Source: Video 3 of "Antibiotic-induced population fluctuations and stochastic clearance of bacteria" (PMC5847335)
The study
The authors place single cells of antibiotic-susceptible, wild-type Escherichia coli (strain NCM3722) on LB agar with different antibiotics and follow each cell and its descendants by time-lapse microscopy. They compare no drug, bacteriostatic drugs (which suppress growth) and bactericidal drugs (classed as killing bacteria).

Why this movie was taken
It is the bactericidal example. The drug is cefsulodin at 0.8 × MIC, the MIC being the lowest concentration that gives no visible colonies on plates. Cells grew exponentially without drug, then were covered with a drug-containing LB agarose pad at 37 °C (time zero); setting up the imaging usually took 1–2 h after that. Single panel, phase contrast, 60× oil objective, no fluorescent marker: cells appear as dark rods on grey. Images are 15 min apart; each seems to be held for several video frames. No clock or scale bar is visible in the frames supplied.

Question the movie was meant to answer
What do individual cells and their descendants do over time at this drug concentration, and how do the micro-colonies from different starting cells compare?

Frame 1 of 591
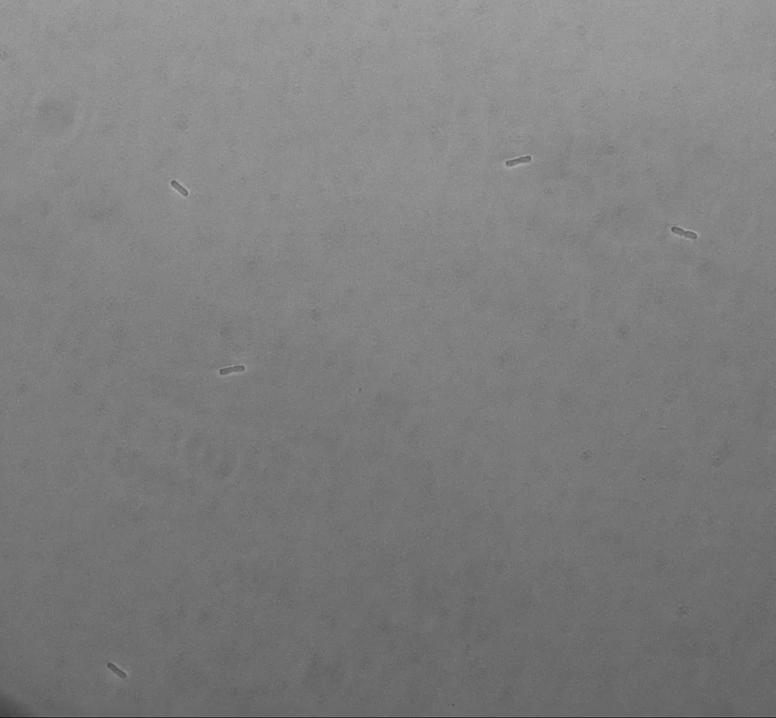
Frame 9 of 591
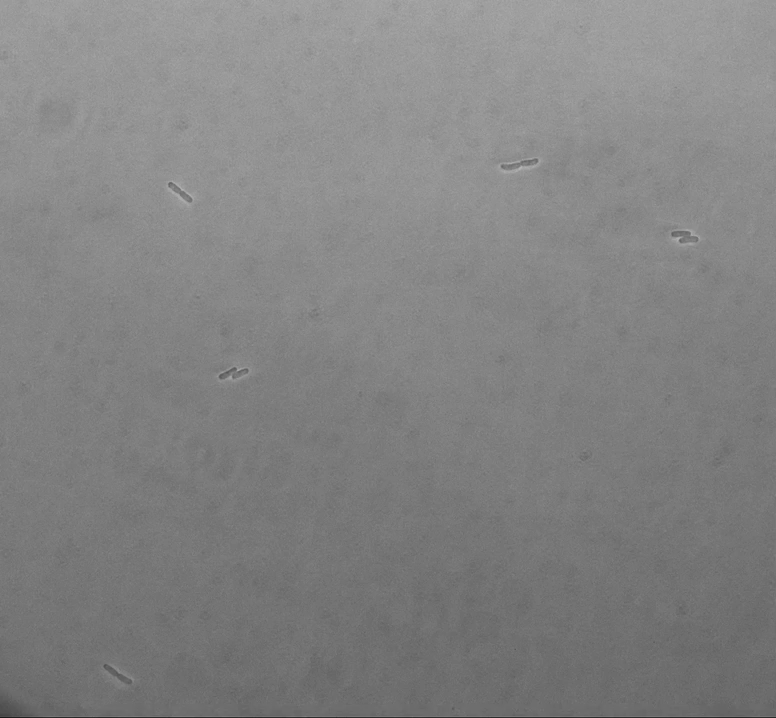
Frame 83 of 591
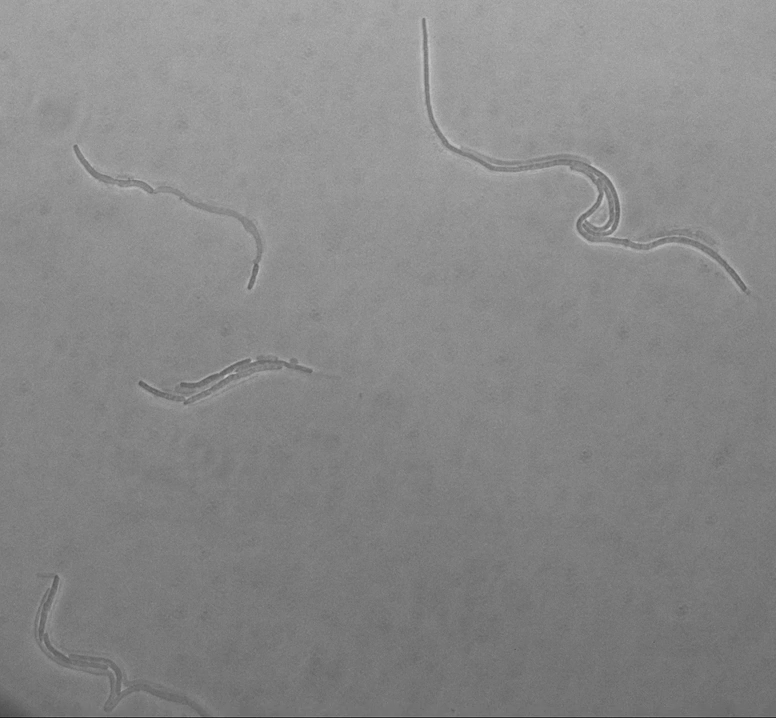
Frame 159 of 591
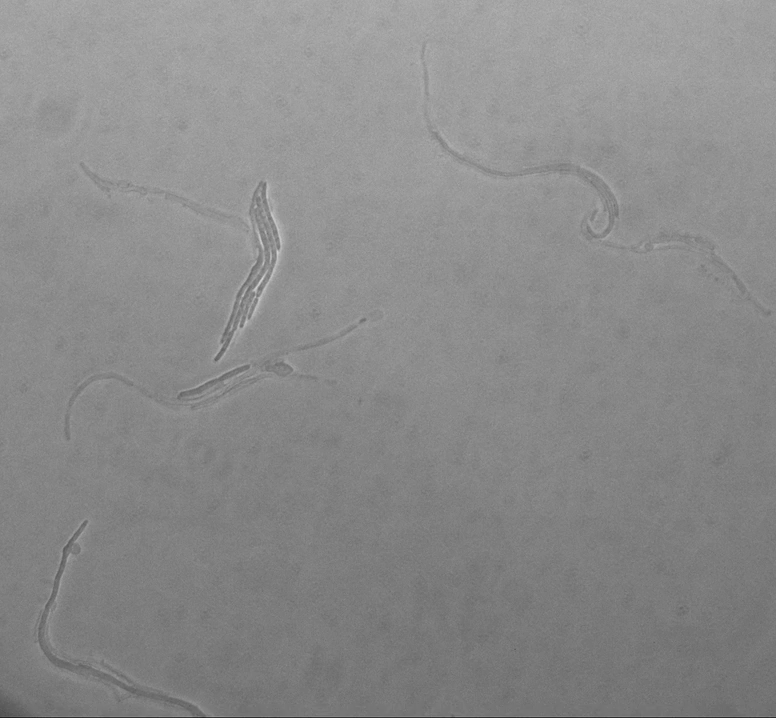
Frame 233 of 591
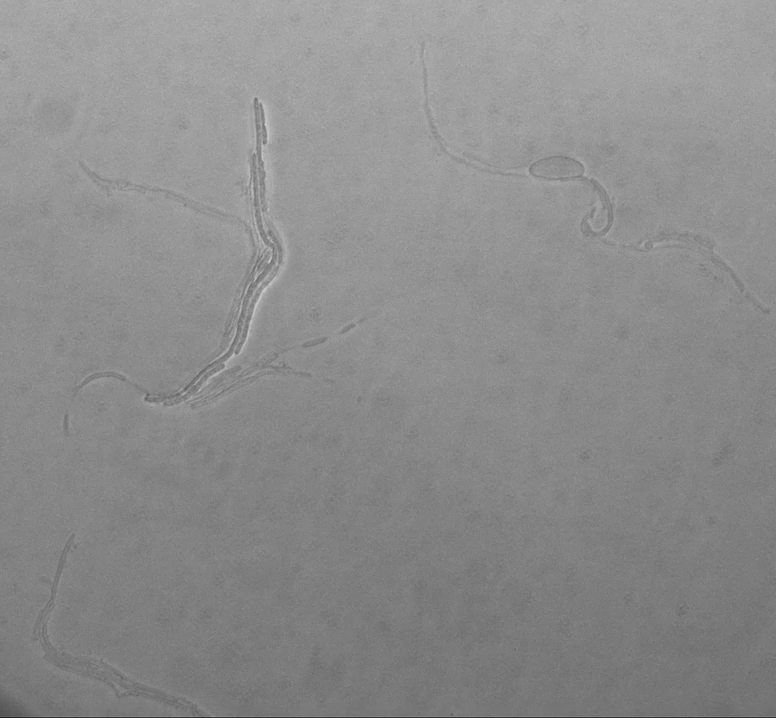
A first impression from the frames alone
A rod cut off at the end of a filament outlives the filament body and founds the only surviving line. Seen: at frame 83 the upper-left filament is pale along most of its length, but a short rod at its very end is dark; it divides by frames 101-134 and founds the colony. At frames 201-217 short dark rods again remain at the bundle's two ends while the middle is pale. Known: a completed septum isolates the cytoplasm of two daughters, and filaments in other stresses such as ciprofloxacin can bud short cells from their tips. Inference: an off-centre division near the pole may separate a sealed compartment with inert polar wall, and little new side wall, from a filament about to fail. Filamentation would then be a route to rescue as well as to death. The notes treat the rod's survival as chance or protein level, not as a result of where the septum formed. The later bundle ends may include separate cells, so only the first case is clear.

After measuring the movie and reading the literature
Short end cell outlives its lysing filament
Under a low dose of a penicillin-type drug, a short bacterium at the end of a long filament stayed alive while the filament body burst and founded the only surviving colony of five in view, but in 7 of 11 lysis events scored by hand it was the end piece that died instead.

First, what could not be tested: no septum marker exists, images are 15 minutes apart, and there is no second cefsulodin movie. The one test of the positional idea that was possible, a hand census, came out against it: an end piece outlived the body in 4 of 11 events and died beside living cells in 7.

The observation itself is real. Under cefsulodin at 0.8 × MIC, a short rod at upper left stays dark while the filament next to it pales. They differ by 10-14 grey levels across a border of 1-2 pixels, against noise of about 3. The rod lengthens, has divided by frame 93, and by eye gives the only growing line among five founders.

The ancestry needs correcting. Until frame 63 two sister filaments lie side by side. The protruding tip belongs to the longer upper one, whose middle vanishes between frames 63 and 70, leaving a faint ghost and a dark piece at each end. The pale filament of frame 83 is most probably the other sister, lysed one image later and only touching the rod. I put this at 75-80%, since the ghost is clear only over part of the length. The upper filament's opposite end also outlived the middle, but was dead by about frame 108.

Survival beside a burst neighbour implies that the cytoplasm was already divided. This is inference: in frame 70 the border is only a slight darkening, and the rod's length before frame 78 does not fit steady growth. The clearest case is frames 333-340, where a distal rod is visibly separate before the adjacent arc lyses. Another near-end survivor divides after frames 175-183. Polar wall and protein levels are untested.

The simplest account is that compartments fail independently and partly by chance, perhaps with shorter ones safer. Eleven unblinded events in one movie cannot exclude a modest end bias.

The source paper describes that chance: some cells killed, others dividing, with colony counts and a birth-death model. Nothing I saw in it concerns position in a filament, though several figures were not opened. The nearest paper opened, PMC9839882, reports tip budding into normally dividing cells under sub-MIC ciprofloxacin and cephalexin; length-dependent lysis is reported for carbenicillin. What is left is one documented example with cefsulodin in which the body lyses and the end cell founds the surviving line. Sampled frames of the no-drug and chloramphenicol movies show no filament lysis and cannot test repetition.

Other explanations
1. Any compartment may survive by chance, position irrelevant: about 70% as the account of who survives. For: end piece outlives body in 4 of 11 events; end piece dies beside living cells in 7 of 11: lower sister's right compartment 70-78, right ends of the centre and lower-right families 70-78, upper bundle cell 138-145, lower bundle tip 175-183, upper part of right filament 183-190, top arc 258-265. Against: 11 unblinded events in one movie cannot exclude a modest bias, and no random-position model was fitted.
2. Shorter compartments are safer because lysis probability rises with filament length (carbenicillin, PMC10333910): about 30%, compatible with 1. For: rod about 20 px beside bodies above 100 px. Against: short end pieces also die (138-145; 130-138 tip by 145). Lengths across events not measured.
3. The rod never belonged to any filament: about 10%. In frames 55-63 it is continuous with the upper filament with no visible gap. It probably did not belong to the pale filament of frame 83 (about 75-80%), which partly meets the first reader's own refutation test.
4. Focus, contrast or display artefact: below 2%; rod and body differ in the same image and the rod divides.
5. Genetic resistance: about 5%, not testable in the movie; the Fig. 1 suppl. 3 caption says replated cefsulodin colonies are in Fig. 1C, which I did not view.

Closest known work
Nearest, opened by passages: PMC9839882: plasmid-free E. coli under sub-MIC ciprofloxacin or cephalexin (a beta-lactam) form filaments that bud repeatedly, mainly at the tips, giving short daughters that divide normally. Same: short viable end cells from drug-induced filaments. Left as new: the drug is cefsulodin, the body lyses around the time of separation, and in one case the end cell founds the only surviving line (1 of 5 founders).
PMC10333910 (opened by passages): lysis probability rises with filament length under carbenicillin; filaments divide after drug removal. Differs: no sub-filament compartments in the passages read.
PMC7082316 (opened by passages): cephalexin filaments bulge and lyse; drug removal before lysis lets them divide at many sites. Differs: recovery after removal.
Abstract openings only: PMC9233674 (UPEC filaments reposition division rings, some die), PMC3490869 (sub-inhibitory cefsulodin acts through PBP1b). PMC4291622 could not be opened; its budding result is recalled, not tested.

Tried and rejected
Single-filament reading of frame 83: replaced by two sister filaments. General rule that end pieces survive: not supported, 4 of 11 events for, 7 against. Artefact from held frames: rejected. Automatic centreline in frame 55 left the cell and was discarded. Region lengths in a check merge touching cells from frame 93 and were not used; the ghost box there failed as a test. No automated lineage tracking and no random-position model were run.

